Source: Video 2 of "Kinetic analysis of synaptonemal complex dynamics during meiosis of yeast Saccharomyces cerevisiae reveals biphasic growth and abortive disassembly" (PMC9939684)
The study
The authors image the synaptonemal complex (SC), the protein structure that joins paired homologous chromosomes in meiosis, in living budding yeast. They use a zip3Δ mutant, in which fewer chromosomes synapse, so that individual SCs can be followed.

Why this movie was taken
It is one of three movies used to examine chromosome behaviour in zip3Δ meiotic prophase nuclei, for comparison with published wild-type behaviour. The yellow signal is Zip1-GFP, an SC central-region protein; it marks synapsed chromosomes, and fainter diffuse signal fills the nucleus. One panel, a 2D projection of one nucleus. The legend gives 200 ms between frames; 120 frames would be about 24 s. The red number at lower left appears to be a frame counter (0 to 119). No scale bar is shown; the paper gives a yeast nucleus as about 2 µm across.

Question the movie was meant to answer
How do synapsed chromosomes behave over seconds in a zip3Δ nucleus, and is this like wild type?

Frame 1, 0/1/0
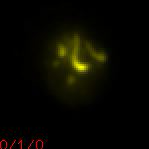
This is a single budding-yeast nucleus in meiotic prophase, where Zip1 filaments bridge the axes of paired homologues to form the synaptonemal complex (SC). Zip3, a SUMO/ubiquitin-ligase-like protein, normally promotes synapsis at recombination sites; without it fewer chromosomes synapse, so Zip1-GFP reports individual SCs against a dim pool of nucleoplasmic Zip1. In wild type, telomeres are tethered through Ndj1 and Mps3 in the nuclear envelope and, with Csm4, coupled to cytoplasmic actin cables, which drag chromosomes around within seconds. The movie asks whether synapsed chromosomes still move this way without Zip3.

At the start, synapsis is partial. One SC-like element runs long and then bends sharply toward a very bright end, a shorter one lies beside it, and an oblique one across from it ends in a brighter spot near the nuclear edge. Two fainter foci may be short SCs or SCs out of focus. The bend could be one flexed bivalent or two overlapping SCs, and the bright end could be overlap, an SC seen end-on, or possibly a Zip1 polycomplex. Most SCs crowd into one half of the nucleus; the other half holds only diffuse Zip1, so probably contains unsynapsed chromatin or the nucleolus. One frame cannot show movement.

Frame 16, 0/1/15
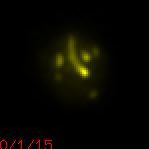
The synapsed chromosomes swing together and also bend separately within about 3 s, so vigorous motion persists without Zip3. Two faint foci beside the short SC first rise slightly over about 0.8 s. They then sweep along the base of the nucleus, through the half that held only diffuse Zip1, over about 1.2 s. The leading focus covers about 1.3 µm (for a 2 µm nucleus) and reaches the opposite edge. Meanwhile the short SC slips down its side and the SC across the nucleus rises, so all turn in one sense. In the last 0.6 s one focus returns by about 0.7 µm, the other slides back by about 0.5 µm, and the SC spots reverse too. The foci travel farther than the SCs, so the nucleus is not turning rigidly; actin pulling on a few telomeres could drag the group, but neither telomeres nor actin is labelled.

The long SC keeps its bright end attached as it straightens, bends sharply again, then partly opens out. This favours one flexed bivalent over two chance-overlapping SCs, though two linked SCs remain possible. The SC across from it merges with it in projection, then separates with a hooked shape and ends as a compact spot, probably tilted or seen end-on rather than disassembled.

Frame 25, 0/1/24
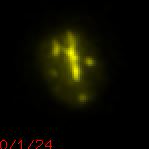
The chromosomes again swing largely together, first one way and then back, over about 1.8 s. The long SC straightens and tilts away from its starting angle, then reverses until it is steep again. Several neighbours turn with it, and the faint focus near the nuclear edge follows the reversal with a quick slide along that edge of about 0.4 µm in one 200 ms step (for a 2 µm nucleus). This suggests a partial turn of the chromosome mass. In wild type, whole-nucleus movement is rare and one actin-led telomere carries groups of neighbouring chromosomes along (PMC8656277), so drag on the group is likelier here than rotation of the nucleus, though neither actin nor telomeres are labelled.

Individual movement is superimposed. The short SC approaches the long one and swings away, while the opposite SC closes on it, separates, and probably ends crossing it: a bright overlap appears mid-length as that SC vanishes from its side. Its companion focus stays behind.

The long SC's bright end stretches into a rod, with a dimmer tip briefly extending beyond it. That favours a tilted or overlapping segment over a compact polycomplex.

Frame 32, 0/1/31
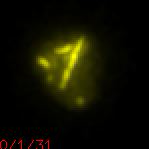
The long SC behaves as a flexible rod under changing load: over about 1.4 s it bows into a smooth arc, then straightens and tilts the other way, mostly within a single 200 ms step. Its Zip1 line stays continuous, so synapsis appears to withstand the bending. A sudden recoil like this would fit a pull at one end being released or redirected, probably through a telomere on actin.

The short SC turns and moves out to the nuclear edge, and the diffuse Zip1 boundary moves out around it by about 0.2 µm (for a 2 µm nucleus) while the opposite boundary hardly shifts. The boundary is still out at the end of this interval. In wild type, the nucleus elongates in the direction of an outward telomere movement (PMC8656277), so this may be a similar pull. The focus at the far edge drifts about 0.4 µm sideways along that edge, then returns in the two steps in which the long SC recoils. Its path runs against the long SC's upper end in the recoil step, which argues against whole-nucleus rotation.

A thin SC segment appears between the short SC and the long SC's upper end, then shortens and brightens beside that end, probably by tilting. It may be the SC that crossed earlier, but the upper end forks and a neighbouring focus merges there, so identities are uncertain.

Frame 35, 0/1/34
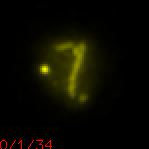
The short SC at the nuclear edge tips toward the viewing axis within one 200 ms step: it keeps its rod shape for about 0.4 s, then appears as a compact, intense Zip1 spot. An end-on rod stacks its Zip1 along the line of sight, and disassembly would not brighten it, so this supports the earlier end-on reading of such spots. The other SCs and the nucleoplasm dim together, most likely because display contrast was rescaled rather than because Zip1 was lost.

The long SC's lower end swings toward the far focus, roughly 0.3–0.4 µm if the nucleus is 2 µm across. The SC bows on the way and ends steeper, its upper part still bent. The far focus shifts much less, so this is again mainly individual movement, probably telomere-led.

The neighbouring SC bends its inner end down against the long SC, then lies flatter, leaving a stub there. The fork is therefore probably contact or overlap between two SCs, not the long SC splitting.

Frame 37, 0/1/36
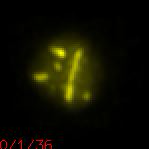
The SCs that touched at the fork come apart, and the long SC relaxes, all within about 0.4 s. The long SC first kinks sharply near its upper end, with extra Zip1 signal at the kink, then opens into a gently curved rod. The neighbouring SC pulls clear, leaving a gap, and shortens with a brighter inner end, probably by tilting. The long SC remains unsplit, which strengthens the reading of the fork as transient contact or overlap.

The short SC at the nuclear edge widens from its intense spot back into a dimmer rod with little change in its total signal, which supports tipping rather than disassembly. It also moves outward by about 0.2 µm (for a 2 µm nucleus), and the diffuse Zip1 boundary is drawn out with it, as if the envelope were being pulled there. The other SCs and nucleoplasm brighten as the spot fades, fitting display rescaling.

The long SC's lower end and the far focus move apart by about 0.15 µm each, reversing their earlier approach, possibly as separate telomere pulls shift. A faint focus appears between the neighbouring and short SCs; it may be material released from the overlap or an SC tilting into view.

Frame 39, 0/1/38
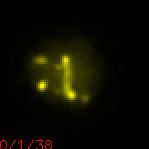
The chromosomes swing round largely together, mostly within a single 200 ms step. The long SC's upper end and the neighbouring SC sweep the same way by roughly 0.4 µm each (for a 2 µm nucleus), the short SC slides along the nuclear edge, and the long SC's lower end moves oppositely. This pattern suggests a partial turn of the chromosome mass or nucleus, probably driven by actin pulling on a few telomeres.

The SCs also tilt individually. The short SC tips back from rod to intense spot, again without sign of lasting disassembly, while the neighbouring SC lengthens and dims as it lies flatter. The long SC appears shorter with brighter ends, and its lower end hooks toward the far focus. This suggests that its ends curve toward the viewing axis, perhaps following the envelope.

The faint focus hardly moves; the long SC sweeps up to it, making it a side stub. This again favours contact or overlap over SC splitting.

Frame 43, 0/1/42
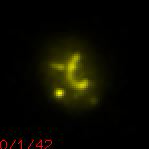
The synapsed chromosomes shift in two phases over about 0.8 s. First the short and neighbouring SCs travel inward together, by about 0.5 µm for a 2 µm nucleus, mostly within 0.4 s. The far focus and the middle of the long SC move much less, so simple drift of the nucleus cannot explain it. The diffuse Zip1 boundary on that side draws in too, so the envelope may be retracting or being pushed, carrying attached SCs with it. The short SC remains a compact spot throughout.

Then the long SC flexes into an S: its upper end kicks outward mainly in one 200 ms step, while its lower hook, having lengthened into a flat foot, swings up and away from the far focus. This fits separate pulls at its two ends, and the foot supports the earlier tilted-end reading, though a second SC touching there remains possible. The side stub disappears as the adjoining upper segment brightens, probably by overlapping it, while the neighbouring SC closes almost to contact.

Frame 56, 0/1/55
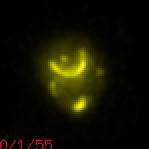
The chromosome set swings round mostly as a unit, so actin pulling on a few telomeres is probably dragging the whole chromosome mass, or turning the nucleus. Within about 1.2 s the far focus climbs one side of the nuclear edge while the short SC travels across the base in the same rotational sense, an in-plane turn of very roughly 60–75°. Over the next 0.8 s the turn reverses by half or more, and over the last 0.6 s it resumes by roughly 20–30°.

The long SC also bends on its own: its foot opens into an arm, making a continuous U that then lasts about 2 s while tilting and widening. This strengthens the reading of one flexible bivalent, with the foot a tilted end. Both ends point the same way, perhaps because both telomeres are held at the envelope.

The neighbouring SC overlaps one arm, is briefly lost, reappears against it, then separates without splitting it. The short SC again alternates between spot and rod. A faint focus reappears inside the U, probably the earlier side stub, now seen as separate.

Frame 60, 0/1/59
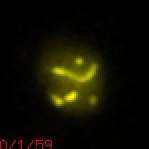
The chromosomes make another partial turn, but only after about 0.6 s of slower, separate movement. In the final 200 ms step, the long SC's more upright arm swings outward and down, the small focus beside it shifts the same way round, and the bright SC at the base slides sideways. The faint focus on the nuclear edge near that arm appears to jump about 0.6 µm (for a 2 µm nucleus) toward the base, though its identity across that jump is uncertain. The long SC's other end and the rod-shaped SC near it barely move, by about 0.1 µm and not in the sense of the turn, so the nucleus is not simply rotating as a rigid body; separate telomere pulls probably add to a shared drag.

The long SC opens from its U into a shallower curve with one end flattened, its Zip1 line unbroken. Its ends may be sliding apart along the envelope. The small focus crosses between the arms without attaching, supporting a separate, probably tilted SC. The base SC meets the rod end to end in projection; nothing yet shows a physical link.

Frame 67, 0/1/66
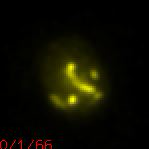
The turn that began at the end of the last interval continues as a burst, then largely stops. In the first 200 ms step the long SC swings by roughly 45°, the small focus on its concave side and the far focus shift the same way round, and the base SCs barely move. The unequal movements suggest a sheared or tilting chromosome mass rather than a rigid nucleus, probably dragged by a few actin-coupled telomeres. The small focus follows a little further over the next step, then settles.

Slower individual movement follows for about 1 s. The far focus reverses along the nuclear edge until it abuts or overlaps the long SC's lower end, probably explaining the dim tail there. The long SC's upper end hooks, straightens, then shortens and brightens, probably by tilting, with its Zip1 line unbroken.

At the base, the rod and its brighter neighbour first form a V, then separate, which weakens the case for a stable end-to-end link. The brighter one becomes a compact spot, probably end-on again.

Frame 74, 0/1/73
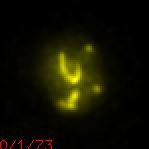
The chromosomes first move individually for about 0.8 s, then turn partly together for 0.6 s. The long SC's upper arm initially curls, then stretches out and dims as it lies flatter, supporting the earlier reading that its short, bright form was tilted. Its tail separates as a discrete far focus, so that contact was probably overlap. The base SC, still end-on, climbs to the long SC's bend without bending it noticeably, then drops away and becomes a rod within one 200 ms step, so lasting attachment there is unlikely.

In the later phase both foci climb the nuclear edge by roughly 0.5 µm (for a 2 µm nucleus), while the upper arm's tip and the other base rod move in the same rotational sense. Actin pulling on a few telomeres could drive this shared turn. The long SC's lower arm hooks further, restoring an unbroken U, probably because its ends are constrained separately.

The base SCs form a V again; repeated meeting makes a link more plausible than I allowed, though overlap remains possible.

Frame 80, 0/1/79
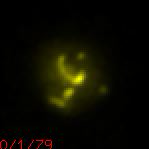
The chromosomes partly reverse their last shared turn: within about 0.6 s both foci slip back down the nuclear edge, the upper one by roughly 0.4 µm (for a 2 µm nucleus), mostly in one 200 ms step. The base SCs move sideways in the same rotational sense. A changed balance of actin pulls on telomeres could cause this, though neither is labelled.

The upper focus then travels about 0.5 µm inward, toward the long SC's open side, while the lower focus stays near the edge. It may be sliding over the curved envelope above or below this plane, or moving through the interior.

The long SC's U widens without a break in Zip1, then its lower arm shortens and brightens, probably by tilting. One base SC meets its bend for a single step and parts without visibly dragging it, again suggesting passing overlap.

The base SCs' V opens and a narrow gap shows more than once, yet they travel together. Since they were also clearly apart in the previous interval, they are probably two SCs rather than one sharply bent SC. A loose tie through unlabelled chromatin or neighbouring telomeres would explain the shared travel, but so would the shared drag.

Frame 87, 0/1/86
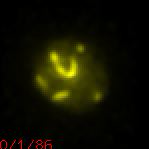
The two base SCs part, so any link between them must be loose or temporary. Over the first 0.6 s they remain a V, with one arm briefly end-on beside the long SC's bend. Over the next 0.4 s the dimmer rod swings toward the side of the nucleus, still meeting its partner at one end. A gap then opens in one 200 ms step and widens to about 0.3 µm (for a 2 µm nucleus), without visible stretching. They are probably separate SCs, although unlabelled, unsynapsed chromatin could still connect them.

Late in this phase the dim rod climbs one nuclear edge while the lower focus slips about 0.4 µm down the opposite edge, suggesting another partial turn, perhaps driven by actin on a few telomeres. The long SC does not follow rigidly: in the last step its upper end kicks outward against that turn, while its compact, bright end lengthens into an arm. The restored U, with unbroken Zip1, supports tilting rather than SC loss. The upper focus moves back toward the edge.

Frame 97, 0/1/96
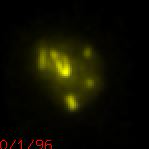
The two base SCs now part widely, so the direct link considered earlier is unlikely. They nearly meet again in the first 0.6 s, but then the dim rod climbs its nuclear edge while its partner moves the opposite way, leaving roughly 1 µm between their nearest ends (for a 2 µm nucleus). The rod covers most of that distance in the last 0.4 s. The lower focus had already reversed inward by about 0.4 µm, so this is not a continuation of the shared turn I suggested; separate telomere pulls probably dominate.

The brighter base SC becomes a compact spot, then reopens into a rod tilted the other way, another end-on passage without SC loss. The diffuse Zip1 outline, nearly round at first, lengthens to about 1.25 times its width and flattens between the climbing rod and the base SC. Since the change is measured relative to the nucleoplasm's own brightness, it probably reflects a real change in nuclear shape, and a telomere pull could be stretching the envelope.

The long SC's U narrows until its arms almost merge beside a bright bend. It may be folding more tightly or turning edge-on; its Zip1 line shows no clear break.

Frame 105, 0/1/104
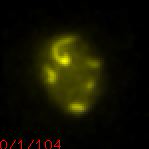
The nuclear envelope seems to recoil as the chromosomes rearrange. For about 1 s the diffuse Zip1 boundary stays drawn out around the dim rod, then becomes a smoother oval as the rod moves about 0.25 µm inward (for a 2 µm nucleus). Since the rod and boundary retract together, this strengthens the reading of a telomere pull that deformed the envelope and was then released. The rod first slips back down the edge, passing through an end-on spot before reopening.

The long SC's closed U reopens within about 0.6 s with Zip1 unbroken, so its arms had only folded or overlapped. Its upper end then sweeps roughly 0.8 µm, bending over into a broad hook, while the short arm compacts and brightens, probably by tilting. The rod and base SC move in the opposite rotational sense, so separate pulls fit better than whole-nucleus rotation.

The upper focus shifts along its edge and lengthens into a short rod, suggesting a small SC previously seen nearly end-on. The lower focus dips and returns.

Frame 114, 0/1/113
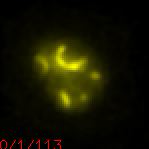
The chromosomes make another partial turn, this time as a staggered wave. The base SC turns first, from flat to about 50° within 0.4 s, while the dim rod climbs its nuclear edge by about 0.5 µm (for a 2 µm nucleus) in 0.8 s, then slips partly back. Over the next second the lower focus drops about 0.4 µm, the upper focus follows by about 0.3 µm, and the base SC shifts sideways and steepens a little more. The sequence fits separate telomere pulls adding to a shared drag, probably by actin, better than rigid rotation.

The long SC's compact end opens into a bright arm within about 0.4 s and then swings outward in the same sense. Its upper tip first travels about 0.7 µm the opposite way, then turns back by about 0.3 µm in the last 0.4 s and joins the turn. The U thus spreads into an L with unbroken Zip1, again supporting tilting over SC loss.

Early on, the diffuse Zip1 boundary flattens between the rod and the base SC and tapers around the latter, then rounds out as that SC moves inward. This is a further hint that pulled chromosomes deform the envelope. The base SC and lower focus briefly touch in projection, then part.

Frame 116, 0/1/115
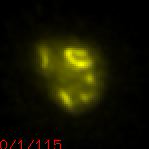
The long SC folds back from an L into a U within one 200 ms step. Its upper end, which had just begun to turn back, whips over by about 0.5 µm (for a 2 µm nucleus) while the lower arm barely moves. So abrupt an acceleration at one end fits a new or redirected telomere pull, and the Zip1 line stays continuous around the new bend. In the next step the bend and lower arm shift by a little under 0.2 µm in the same rotational sense as the upper end had taken, and the U narrows.

The dim rod turns upright as it climbs its edge slightly, and the upper focus moves down and inward by a little under 0.2 µm. The base SC only rocks steeper and back, and the lower focus shows no net shift. The earlier turn therefore seems to continue mainly among the upper SCs, more like shear within the chromosome mass than rigid nuclear rotation, though tilting could contribute.

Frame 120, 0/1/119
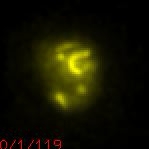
The chromosomes end the movie in another partial turn, led by the dim rod. The rod slips slightly down its edge, then sweeps about 0.7 µm (for a 2 µm nucleus) over the last 0.4 s, ending bent along the top of the nucleus. Its path fits a telomere sliding along the envelope, probably on actin. The bright spot at its trailing end may be a tilted tip or a separate SC.

The long SC curls until its two ends nearly meet, making an almost closed ring for about 0.6 s, then reopens in the last step as its upper arm tilts outward. Only a dim patch then lies where the lower arm had been, probably that arm turned or out of focus. It still bends independently of the base SC, which moves under 0.2 µm in the sense of the rod. The lower focus travels about 0.3 µm inward, while the upper focus disappears in one step beside the long SC's lower arm, most likely by moving into overlap with it.

Across about 24 s, this zip3Δ nucleus keeps rapid, reversible movements resembling those described in wild type. One nucleus cannot show that rates are equal.

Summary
Homologous chromosomes in this zip3Δ nucleus are joined by only a few SCs, reported by Zip1-GFP, and these move continually for about 24 s. In wild type, telomeres in the nuclear envelope are coupled through Ndj1, Mps3, Mps2 and Csm4 to Myo2 and cytoplasmic actin, which move the chromosomes (PMC7781623). That machinery is not labelled here, but the motion fits it. The long SC starts bent (0 s), is a gently curved rod at 7.2 s, lies as a shallow curve at 11.8 s, folds into a nearly closed U by 19.2 s, curls almost into a ring near 23.4 s and reopens with a faded arm at 23.8 s. Its Zip1 line shows no clear break. Shorter SCs alternate between rods and bright spots; in the clearest case (6.4–7.6 s) the peak signal more than doubled while total signal varied less, which supports tilting. Partial shared turns (for example 1.2–3 s and 8.4–11 s) alternate with separate movements, often in 200 ms jumps of up to about 0.5 µm. The chromosomes therefore seem to feel both separate telomere pulls and a shared drag.

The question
The synapsed chromosomes bend, slide along the nuclear edge, meet, part and partly turn together, reversing within seconds. Counter values 36, 59, 96 and 119 show the long SC's changing shape and its neighbours' rearrangement; 36–38 and 113–115 show single-step jumps, and 6–15 and 42–55 shared turns. This part of the question is answered clearly. The likeness to wild type is answered only partly. The kinds of movement match published wild-type behaviour: a lead telomere carries neighbouring chromosomes along, single telomeres step 0–1 µm in 500 ms, and whole-nucleus movement is rare (PMC8656277). The paper's other two movies also show SCs flexing or being drawn out of the main mass. Zip3 therefore does not seem essential for these movements. One nucleus in projection, without a wild-type movie, cannot compare speeds or frequencies. Motion in depth is hidden, each frame's brightness is rescaled, and identities are sometimes uncertain.

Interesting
First, the diffuse Zip1 boundary followed the outlying SCs. It stood out around the short SC at 7.2–7.6 s and drew in by about 0.4 µm by 8.4 s while the opposite edge hardly moved; it was drawn out again around the dim rod near 20 s and fell back by about 0.2 µm as the rod moved inward by 20.8 s. Telomere pulls may deform the envelope and then release it, as described in wild type (PMC8656277). I am fairly sure of the shape change, because it holds relative to the nucleoplasm's own brightness, but not of its cause. Imaging a nuclear-pore marker with Zip1, with and without Csm4 or latrunculin B, would test this.

Second, the long SC repeatedly folds and reopens without visible Zip1 loss. The SC may tolerate strong bending elastically, perhaps with a favoured hinge. I am fairly sure of the flexing but unsure of a hinge. Three-dimensional tracking of curvature against a labelled locus, plus photobleaching at bends to detect subunit exchange, would test it.

Third, the two base SCs met repeatedly as a V (counter 59–89), with clear gaps between meetings, then parted by about 1 µm by 96. They may have been linked loosely by telomere clustering or unsynapsed chromatin, or merely overlapped while dragged together. My confidence is low. Labelling telomeres and chromosome axes in fast 3D imaging would distinguish these.

